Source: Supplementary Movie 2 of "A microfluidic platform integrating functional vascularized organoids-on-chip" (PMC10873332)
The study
The authors build a plastic chip in which flow carries a spheroid or organoid into a U-cup trap bypassed by a serpentine channel. They culture it there in fibrin gel with endothelial cells and test how vessel networks form and carry flow.

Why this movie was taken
It is a flow test of a mesenchymal spheroid (human fibroblasts plus GFP-HUVECs) surrounded by gel-embedded RFP-HUVECs, on day 13 on-chip. Fluorescent beads (1 µm in the matching figure) were injected at 10 µl/min. The frames are processed: moving bead signal was binarized and thinned to lines (ImageJ skeletonize), so lines are bead signal, not cells or vessel walls. Three clips follow one another: white lines; pixels colour-coded by time; and a colour-coded close-up at the trap entrance. The colour key is not given. Clock in seconds, 0.00 s in the first frame and 8.26 s in the last; it may restart between clips. Methods state capture at 15 Hz. Scale bars 200 µm (first frame) and 100 µm (last frame).

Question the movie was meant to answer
Where do beads travel in the imaged area, and how is their signal distributed over time?

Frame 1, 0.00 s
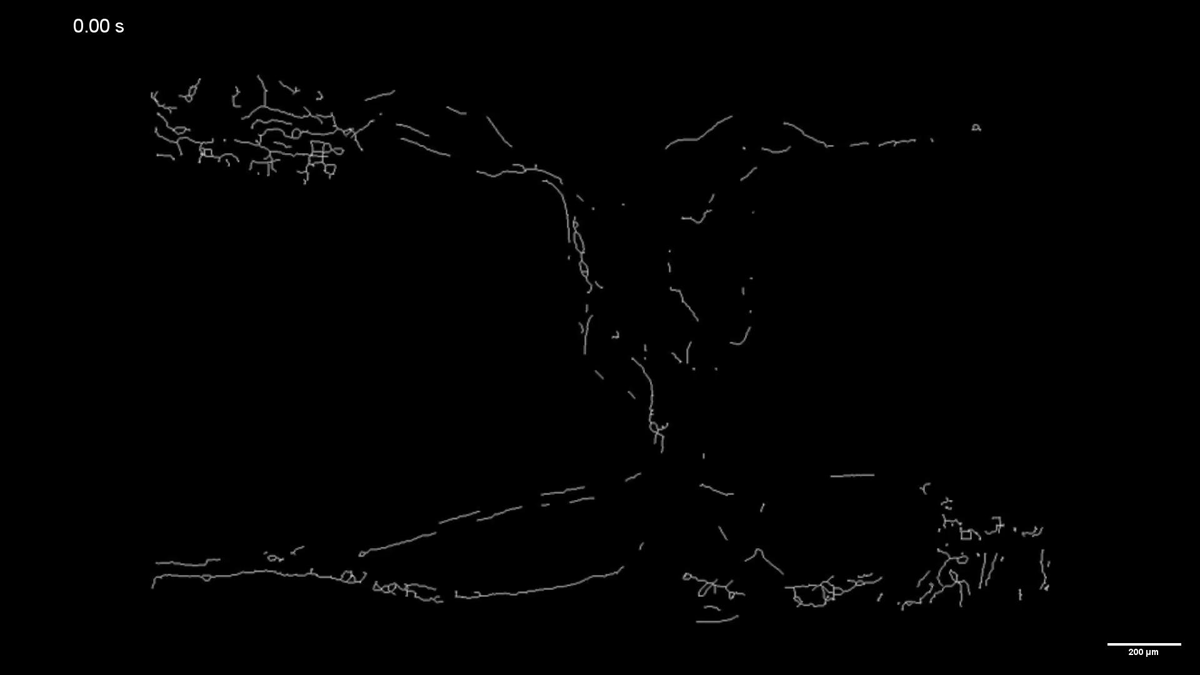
This is an engineered vascular bed. A fibroblast spheroid containing GFP-HUVECs sits in a U-cup trap, surrounded by RFP-HUVECs in fibrin. In similar co-cultures, endothelial cells join into cords and hollow them into lumens, while fibroblasts supply angiogenic factors and matrix and stabilise the tubes. If lumens connect with each other and open to the channel, a pressure difference can drive fluid through them. The 1 µm beads, smaller than red cells, test whether that connection exists on day 13 and which branches carry flow.

Beads are already in the imaged area at clock zero, so this is not the arrival of an empty network's first beads. Their signal follows narrow, curved and branching routes: one long path bends and descends to a central convergence, from which others diverge, and sparser segments outline a loop beside it. Such confinement fits perfused lumens better than seepage through fibrin, though chip channels or gaps along the gel could also guide beads. The dense tangles at two far ends probably mark wider, bead-rich spaces, where thinning merges crowded signal into false meshes. Breaks in lines need not be breaks in vessels, and dark areas may hold cells or unperfused tubes. One frame cannot give flow direction or speed.

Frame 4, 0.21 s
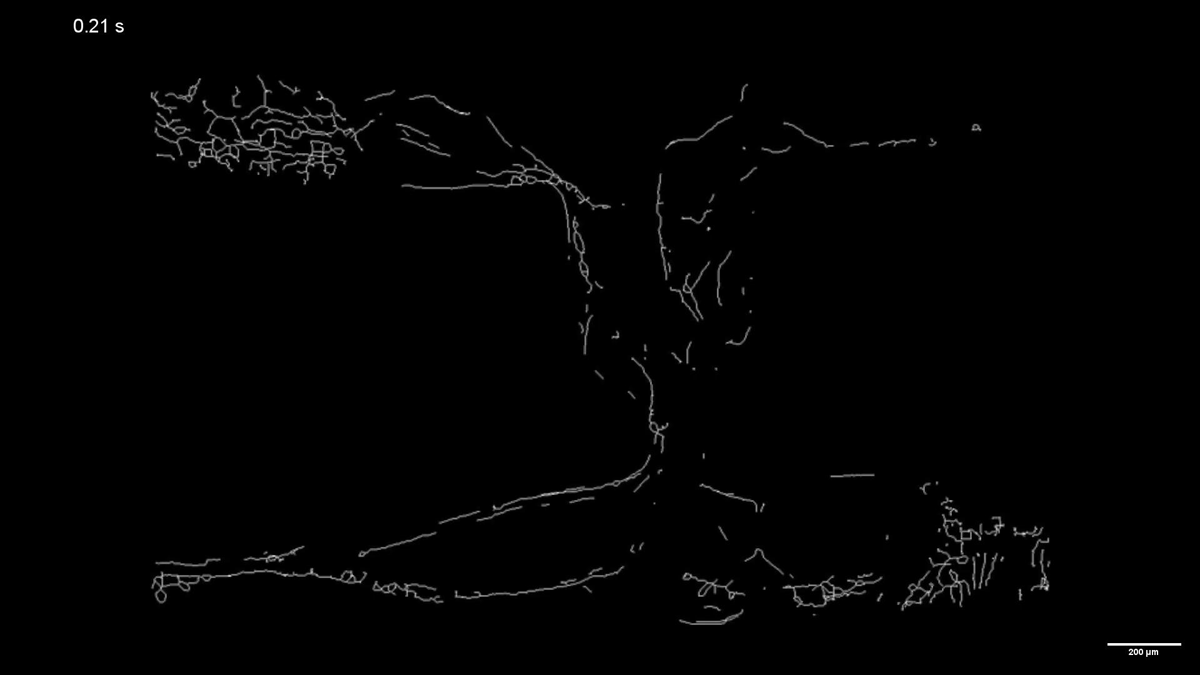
Beads are passing through more of the connected routes, including stretches that were blank at time zero. New signal closes much of the gap between the central convergence and one of the diverging branches, so the descending path now curves almost continuously into it. This supports the earlier caution that breaks in the lines need not be breaks in the lumen: 1 µm beads probably pass intermittently, and each passage samples only part of a vessel.

Near the upper bend, a long feeder and a short offshoot appear, suggesting a junction where flow joins or divides. One side of the neighbouring loop gains a stretch of roughly 300 µm, with shorter branches inside it, so beads also reach this side network. HUVECs cannot build such lengths in 0.21 s; these spaces already existed.

Nearly all earlier segments remain in place, probably because the display accumulates signal. Persistence therefore does not show trapped beads or steady flow, and direction remains unresolved.

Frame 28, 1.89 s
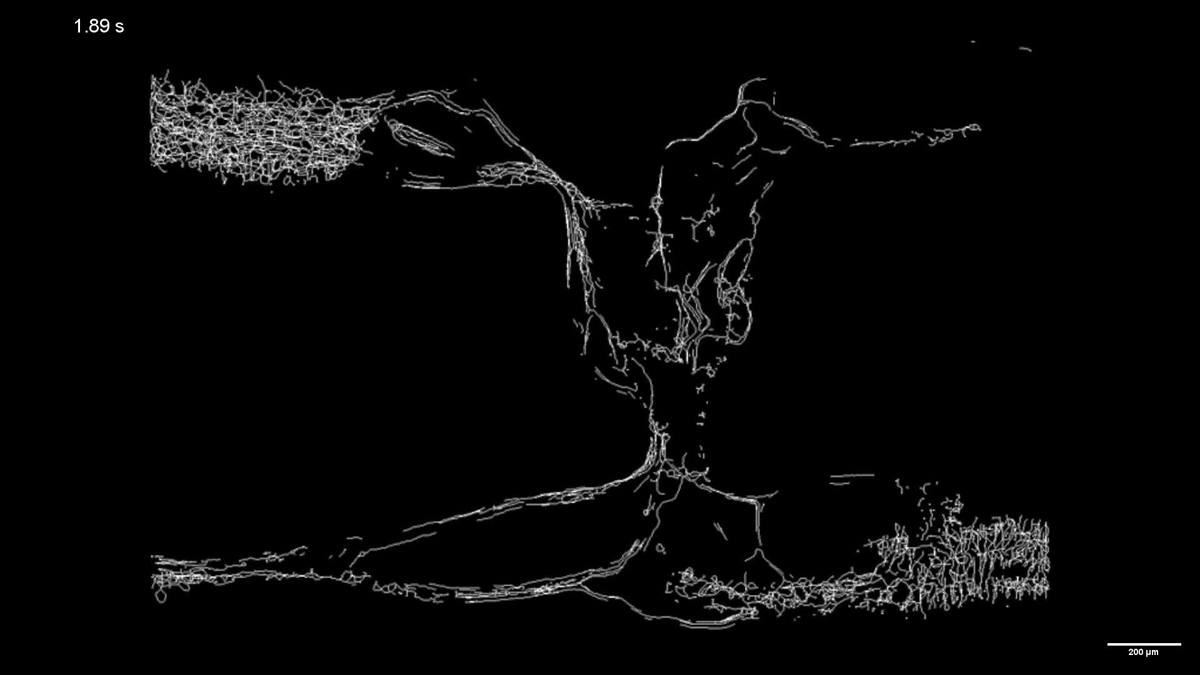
Beads are sampling a connected set of pre-existing routes, and the circuit is becoming more complete. By about 1.3 s they have traced a link from the central convergence into the lower path. By 1.6 s, another branch leaves that path, and the opposite outgoing branch is nearly continuous around its bend. Several bead paths therefore split and rejoin, as expected of anastomosed HUVEC lumens, although gel-edge gaps remain possible.

Main routes gain closely parallel tracks, probably from beads on different streamlines in one wide lumen or from adjacent vessels. The neighbouring loop fills along its other side, and short, irregular traces bridge its base toward the descending path. Only scattered dots run from there to the convergence, so that connection is uncertain.

The dense ends fill into broad bands, one with straight sides about 250 µm apart, making chip channels more likely than vessels there. Earlier lines persist, supporting an accumulating display: greater density means more detections, not faster flow or growth. The order of filling does not establish direction.

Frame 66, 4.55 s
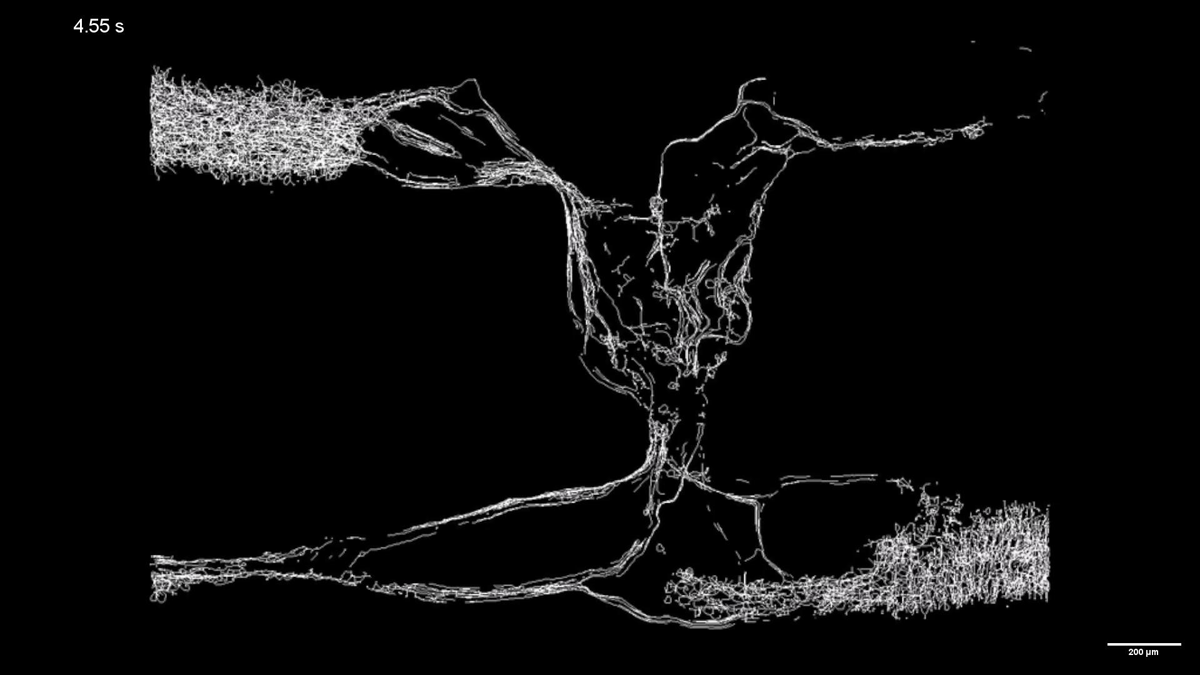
Beads keep reusing the same lumens, while less-travelled branches slowly reveal their connections. The main paths mostly thicken over these 2.7 s, suggesting that the earlier frames had already sampled the principal conduits. Late-filling branches probably receive fewer beads, through higher resistance or uneven partitioning at junctions, although weak detection could also delay them.

By about 3.2 s, the loop's far side reaches the upper feeder near its junction. Beyond the central convergence, a side branch gains about 270 µm of nearly continuous track by 4.1 s, leaving only short gaps toward the bead-rich channel: probably a parallel outlet or inlet. A longer trace by 2.8 s also strengthens the uncertain link between loop and convergence, though dots remain above it.

Short, crooked traces now spread between the descending path and loop, probably within the trap. They could mark small, tortuous vessels in or over the spheroid, or slow or stuck beads; without depth, perfusion of its core is unproven.

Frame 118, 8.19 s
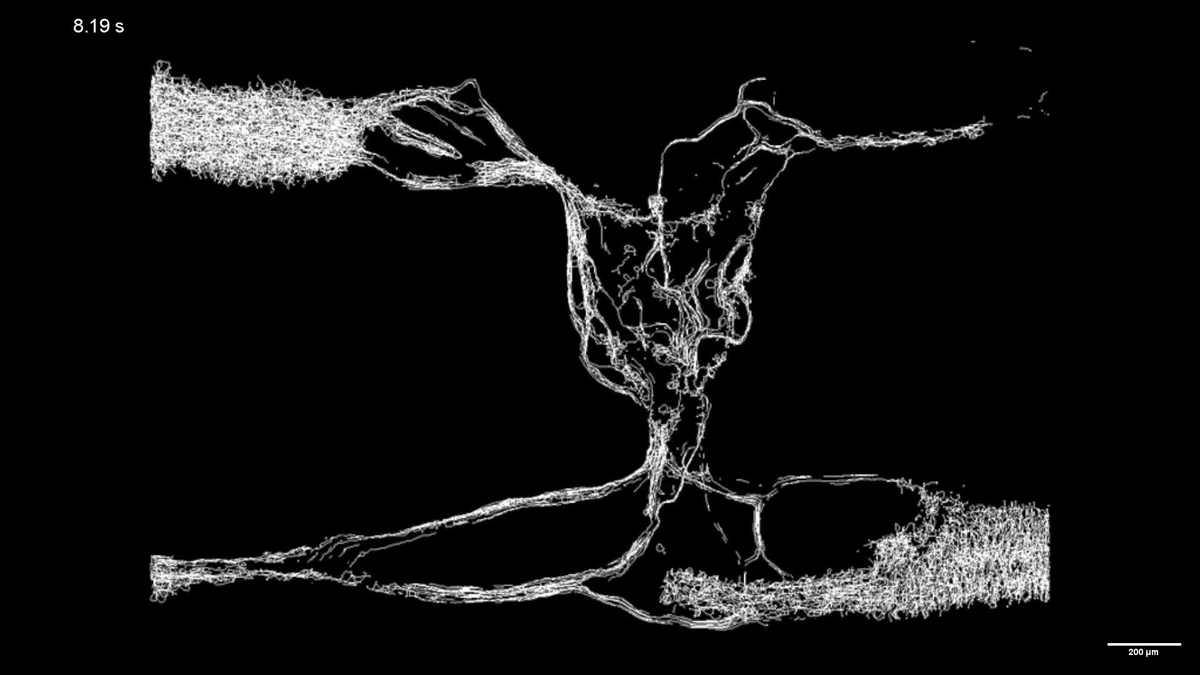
The bead-accessible circuit now looks almost fully sampled: beads retrace known routes and close remaining gaps without revealing another major conduit. The outer strand of the descending path becomes nearly continuous toward the convergence, and the side branch beyond it now reaches the bead-rich channel, supporting the proposed parallel outlet or inlet. A strand along the other side of the neck also fills in, strengthening the link between loop and convergence.

Across the trap mouth, scattered traces join into a nearly continuous crosswise route between the descending path and loop. This could be an anastomosis connecting the two sides, or fluid slipping along the spheroid or gel edge. Inside the trap, many traces stay short and disconnected, so perfusion of the spheroid's core remains unproven.

Large areas between routes stay dark as beads accumulate, arguing against widespread bead escape into fibrin. That fits continuous endothelial walls, but intact gel may also exclude 1 µm beads, so barrier function is untested.

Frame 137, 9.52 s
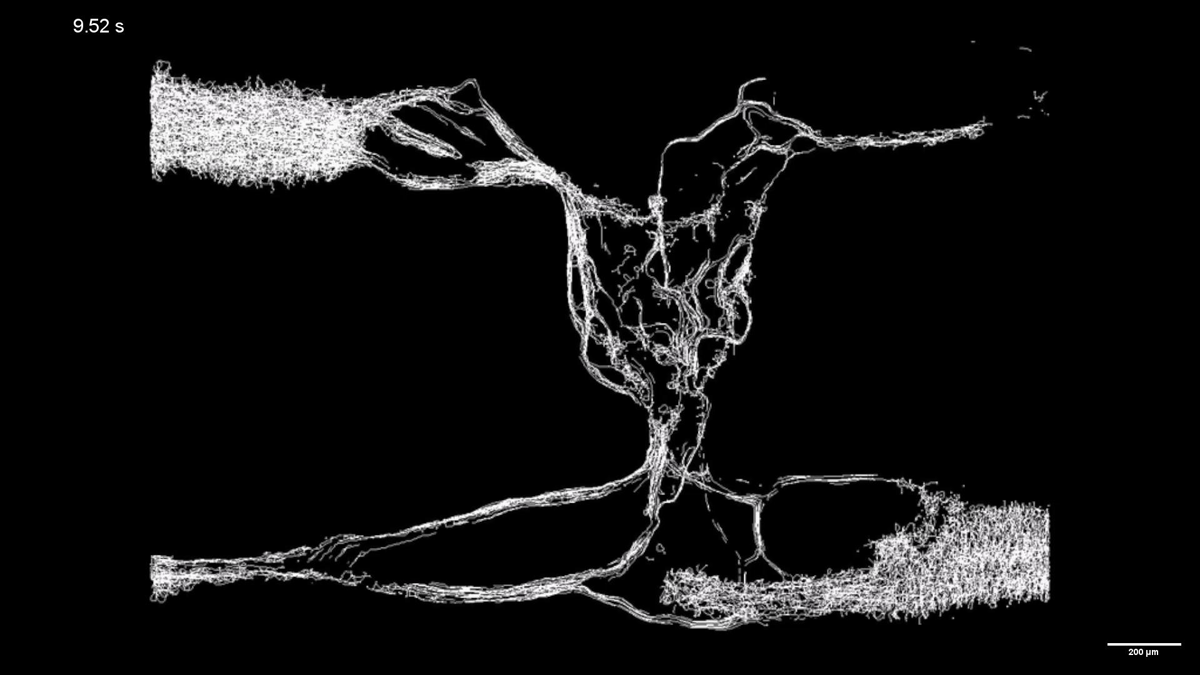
The perfused circuit barely changes over these 1.3 s: beads open up no new major route, and the side branch arching toward the bead-rich channel only gains short stretches that make its track more continuous. Beads therefore probably still pass through that branch, but the established paths are now so densely marked that repeat passages add little. A plateau in this accumulating record means that the accessible routes have been sampled, not that flow has stopped or become steady.

The faint strand between the central convergence and the channel stays broken here, yet the unthinned recording of the same beads (Movie 1) shows bright, sharply focused beads in it during this interval. Its gaps are therefore missed detections in an open lumen, not a closed or out-of-focus vessel, although its traffic is occasional. Beyond the loop's upper feeder, a few new marks appear among isolated traces without joining it, so a continuation there is still only a possibility. Inside the trap, the short traces do not link into a through-route, leaving perfusion of the spheroid's core unproven.

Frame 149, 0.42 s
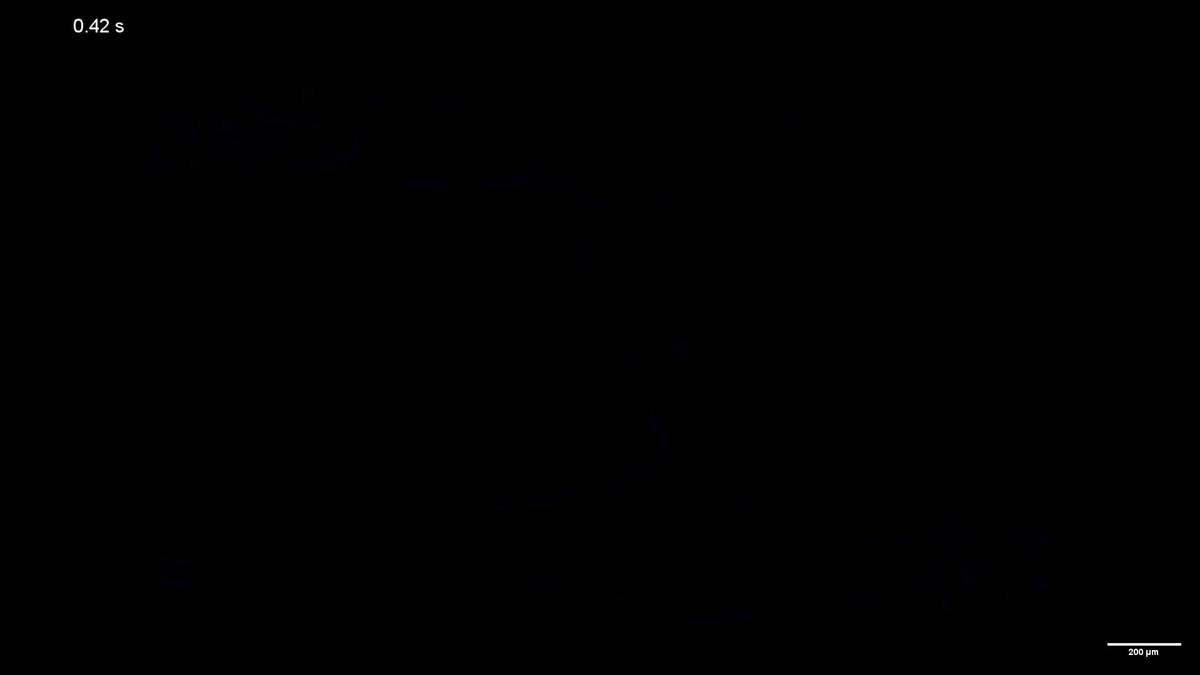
The vessels have not emptied: the time-coded clip has begun and its clock has restarted, so the near-blank view holds only the first 0.42 s of bead detections, and the time scale starts so dark that these earliest marks are almost invisible. Its later segments appear at the same clock times and places as in the first clip. It therefore replays the same beads, and its agreement with that clip is not independent evidence.

Beads are already spread through the circuit, with no front advancing from one end, as expected of lumens perfused before the clip began. They mark both bead-rich channels, the lower of the two links from the upper channel, the top of the descending path, the central convergence and one long outgoing branch. The near side of the loop and a strand continuing into the trap are also marked, so beads reach the trap region early, in or over the spheroid. Blank stretches such as the loop's far side cannot be read as empty or little-used lumens, because the first clip already showed beads there at this time. Flow direction remains unresolved.

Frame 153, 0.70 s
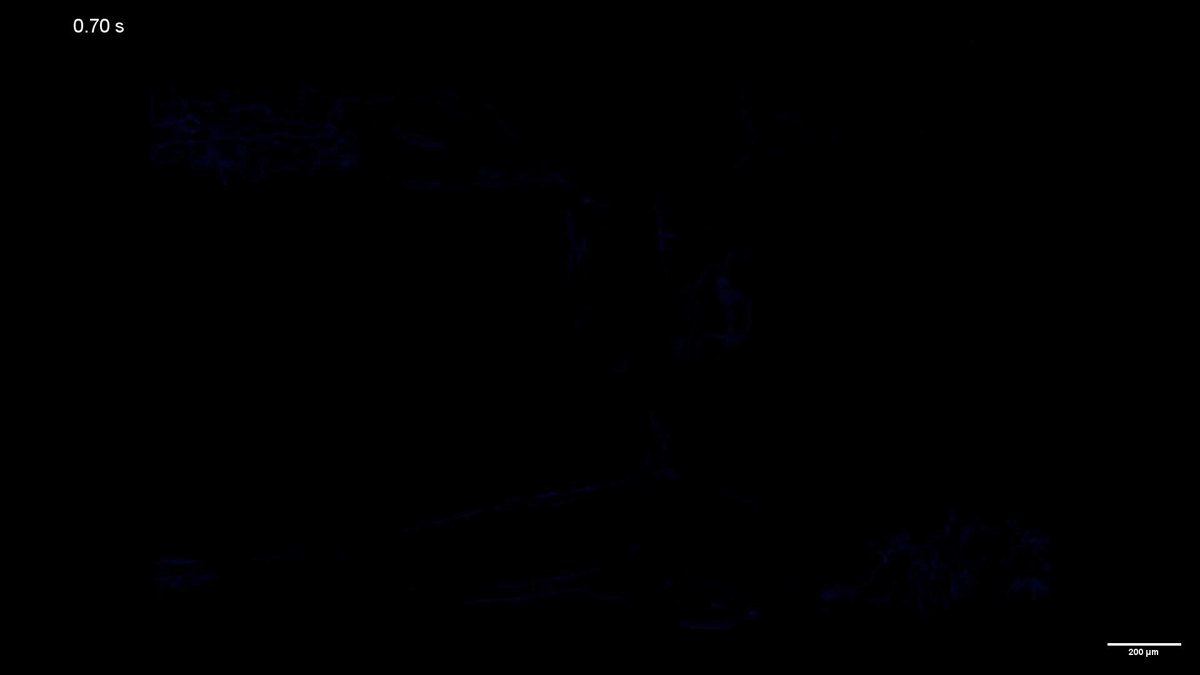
Beads keep flowing through lumens that were already open, and one local circuit in the trap becomes visible. The lower path gains two converging strands by 0.49 s, probably two vessels meeting at a junction or two streams in one wide lumen. The long branch leaving the convergence gains about 250 µm at its far end by 0.70 s. The same stretch was added in a single update of the first clip, so it holds one camera frame of motion. If a single bead drew it in one 15 Hz frame, that bead moved at roughly 3-4 mm/s. Because the stretch came all at once, it shows no direction, and different beads could have marked adjoining parts.

Beside the strand entering the trap, an arm appears by 0.49 s, lengthens, and by 0.70 s curves back as a ring with a dense patch. This could be a small vascular loop in or over the spheroid, but thinning the outline of a bead cluster or a broad bright area can also produce rings. It does not prove core perfusion. The crosswise route stays mostly unmarked, but early marks are still drawn very darkly, so this says little about its traffic.

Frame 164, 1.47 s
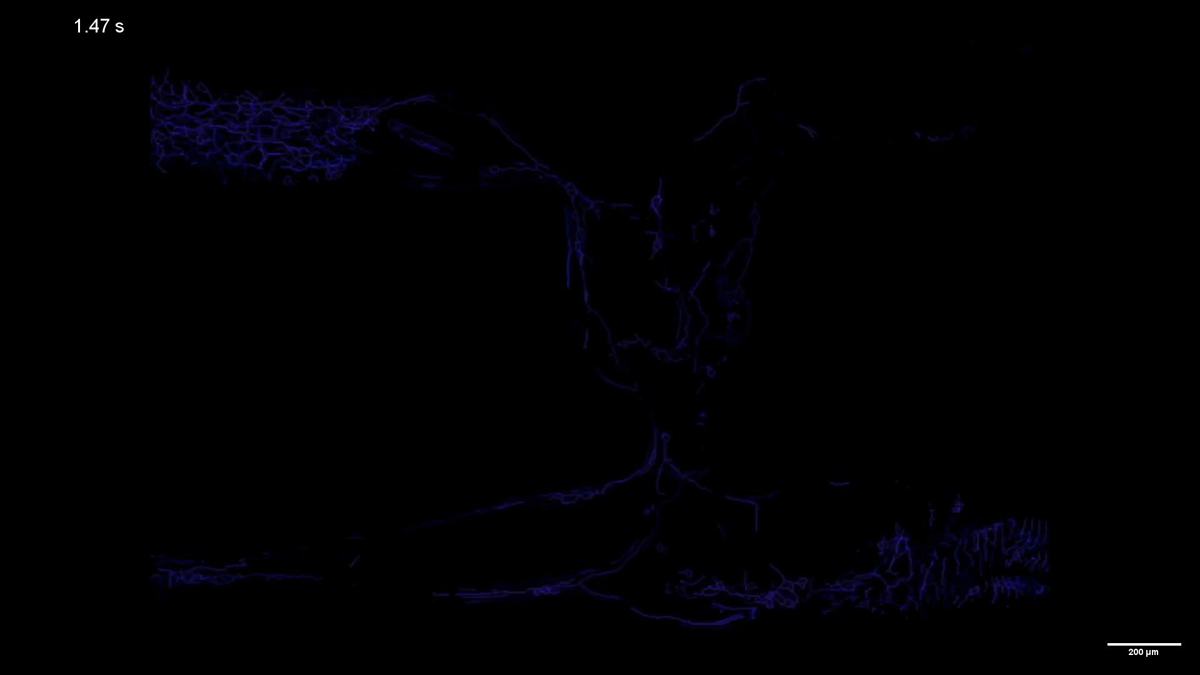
Beads now visibly sample most of the circuit's main branches: by 1.47 s the replay shows the same splitting and rejoining routes as the first clip. The upper link from the bead-rich channel fills in and meets the lower link at the head of the descending path, as expected of two parallel lumens joining. Past the central convergence, beads mark the opposite outgoing branch, a link into the lower path, and an arching branch leaving that path. The loop's far side and upper feeder also become visible, so their earlier blanks came from sparse sampling and dark drawing of the first detections, not closed vessels.

In the trap, an irregular trace crosses from the descending path's side at the base and bends up toward the loop. This suggests a connection around or over the spheroid, but gel-edge slip is possible and core perfusion remains unproven. The crosswise route at the mouth gains only short pieces. Gaps also remain at the neck, and flow direction is still unresolved.

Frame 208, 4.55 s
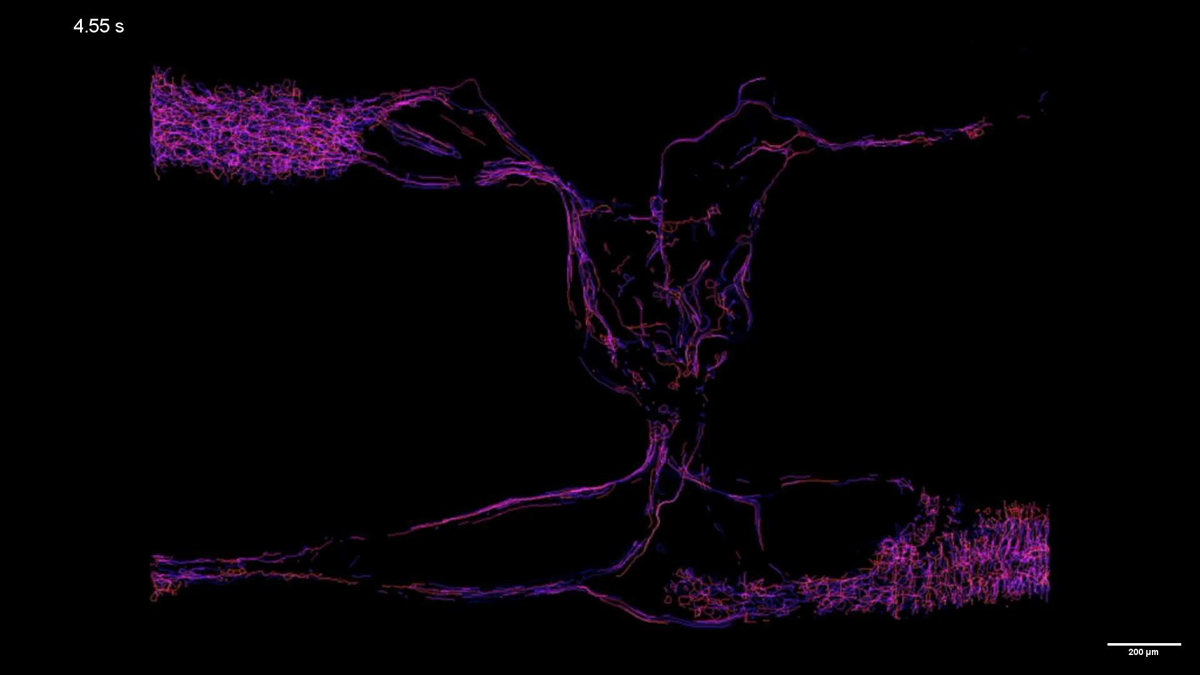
Bead traffic is continuing through the same circuit rather than passing as one pulse. The descending path, central convergence and outgoing branches each carry interleaved early and late detections, with no time gradient from one end to the other. That fits ongoing perfusion of open lumens, although mixed times cannot show that the flow is steady, or its direction. The older traces' brightening is probably a display effect, not added beads.

Less-used connections emerge meanwhile. The loop's upper feeder becomes nearly continuous over roughly 450 µm by 3.0 s, and by 3.5 s it visibly divides into the loop's two sides, as expected of anastomosed vessels. The side branch beyond the convergence approaches the bead-rich channel, with gaps. A strand along the neck's other side strengthens the loop-to-convergence link.

The crosswise route at the trap mouth consists largely of late detections, supporting sparse traffic there. Inside the trap, traces multiply but stay short and tangled, so core perfusion remains unproven.

